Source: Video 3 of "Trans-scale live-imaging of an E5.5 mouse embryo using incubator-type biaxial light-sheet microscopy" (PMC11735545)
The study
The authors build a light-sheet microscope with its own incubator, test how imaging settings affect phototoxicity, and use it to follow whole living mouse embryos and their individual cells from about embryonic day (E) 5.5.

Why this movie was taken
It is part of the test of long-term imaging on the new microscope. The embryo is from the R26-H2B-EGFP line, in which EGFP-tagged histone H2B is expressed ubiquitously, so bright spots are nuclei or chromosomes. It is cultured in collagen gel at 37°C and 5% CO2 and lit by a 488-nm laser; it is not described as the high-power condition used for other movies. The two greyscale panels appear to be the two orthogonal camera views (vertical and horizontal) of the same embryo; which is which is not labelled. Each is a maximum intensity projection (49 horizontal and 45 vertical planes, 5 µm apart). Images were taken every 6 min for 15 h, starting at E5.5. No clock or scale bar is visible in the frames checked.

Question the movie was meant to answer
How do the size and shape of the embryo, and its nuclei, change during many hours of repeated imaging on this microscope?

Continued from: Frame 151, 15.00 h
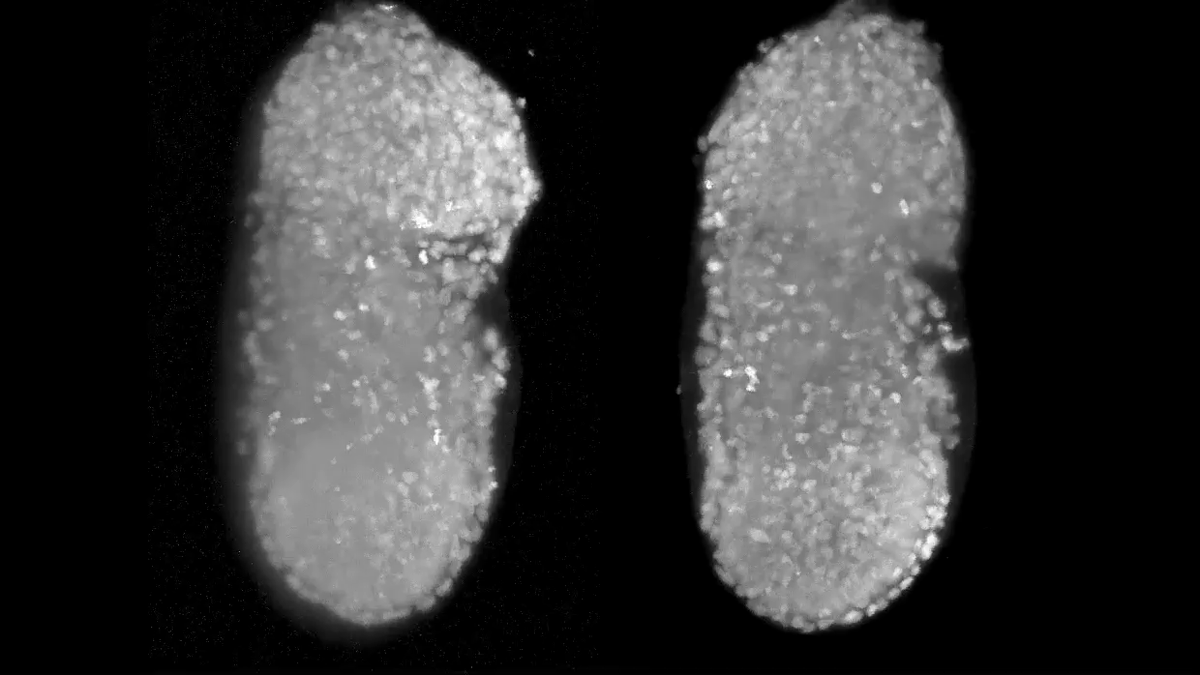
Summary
This early post-implantation egg cylinder grows by repeated cell division while keeping its basic architecture: a distal epiblast, extraembryonic ectoderm above it, a visceral endoderm wrap and a probable ectoplacental cone at the proximal end. H2B-EGFP shows chromatin condensing, separating and decondensing throughout.

In the first 3 h the thick distal endoderm leaves the tip and moves up one flank, which marks the future anterior side: the tip's rim thins, a bulge of nuclei forms over the epiblast and flattens, and the authors' cell tracks of this embryo show the same movement. Meanwhile the cone's ragged surface smooths and settles into line with the cylinder. From about 4 to 8 h, mitoses are frequent in the epiblast region and proximal endoderm. A rosette near the tip at 7.60 h becomes paired masses by 7.70 h, then dimmer nuclei by 8.40 h. Length and girth both increase by 9.50 h; later growth is mainly radial. Endoderm cells condense their chromatin in the outer, apical zone, and daughters rejoin the nuclear row within about 0.2–0.5 h of separating. New mitoses still begin at 15.00 h. Bright, irregular material stays in place at the cone's lower edge from the first hour to the last, probably localized dead cells or debris.

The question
The movie answers this partly. Embryo size and shape are clear: comparing 0.00 with 15.00 h, the cylinder's outer girth increases by roughly 55–65% in both orthogonal views and its projected area nearly doubles. Length increases by about a fifth if the loose cells on the cone are counted at the start, or a third if only solid tissue is. It becomes stouter and smoother, and its waist beneath the cone fills out except for a crease on one side. Nuclei keep cycling, with plates separating at 12.40–13.00 h, 14.00 h and 14.60–14.70 h, and no widespread fragmentation or arrest. The histone signal rises by about half and shows no net bleaching, unless display scaling changed. By contrast, in the authors' movie of an embryo damaged by high-power light, bright fragments crowd the epiblast within 3–4 h and girth gains only about 20–25% in 15 h. Changes in interphase nuclear size, nuclear number and division rate are not resolved, because projection overlaps cells and planes are 5 µm apart. Without an unilluminated control, normal growth rate and absence of subtle phototoxicity remain unproven.

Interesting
1. Axis formation proceeds under repeated imaging: distal endoderm reaches the epiblast's proximal edge by about 3 h and stays there in the tracks to 6 h, as in other embryos, where it halts at the junction (PMC4216468). I am fairly confident, because the tracks and the thinning tip agree, but cell identity rests on the authors' labels. A Cer1 or Lefty1 reporter in the same embryo would confirm it. Endoderm mitoses appear on the posterior flank at 0.60–0.90 h; whether they help, as proposed elsewhere (PMC6553843), is untested.

2. Visceral endoderm nuclei move outward before condensing and divide within the epithelial plane (1.50–2.30 h, 8.80–10.00 h, 13.40–14.40 h). Some plates seem to turn from edge-on to face-on before dividing (9.50–9.90 h, 11.30–11.60 h), probably swinging within the plane. I am confident about apical mitosis, moderately about plate turning. Membrane and spindle reporters with single-cell tracking in 3D would test both.

3. The embryo gains far more girth than length. Whether outside confinement shapes the egg cylinder is disputed: one group reported that elongation needs stiffer gels, another that embryos elongate similarly across gel stiffnesses (PMC4670986). Unconstrained culture, taller endoderm or fluid could each favour widening; the authors' optical sections of this embryo show a lumen inside the epiblast from the start. The shape change is certain, its cause speculative. Measuring tissue and lumen volumes in channels or gels of different stiffness would separate these.

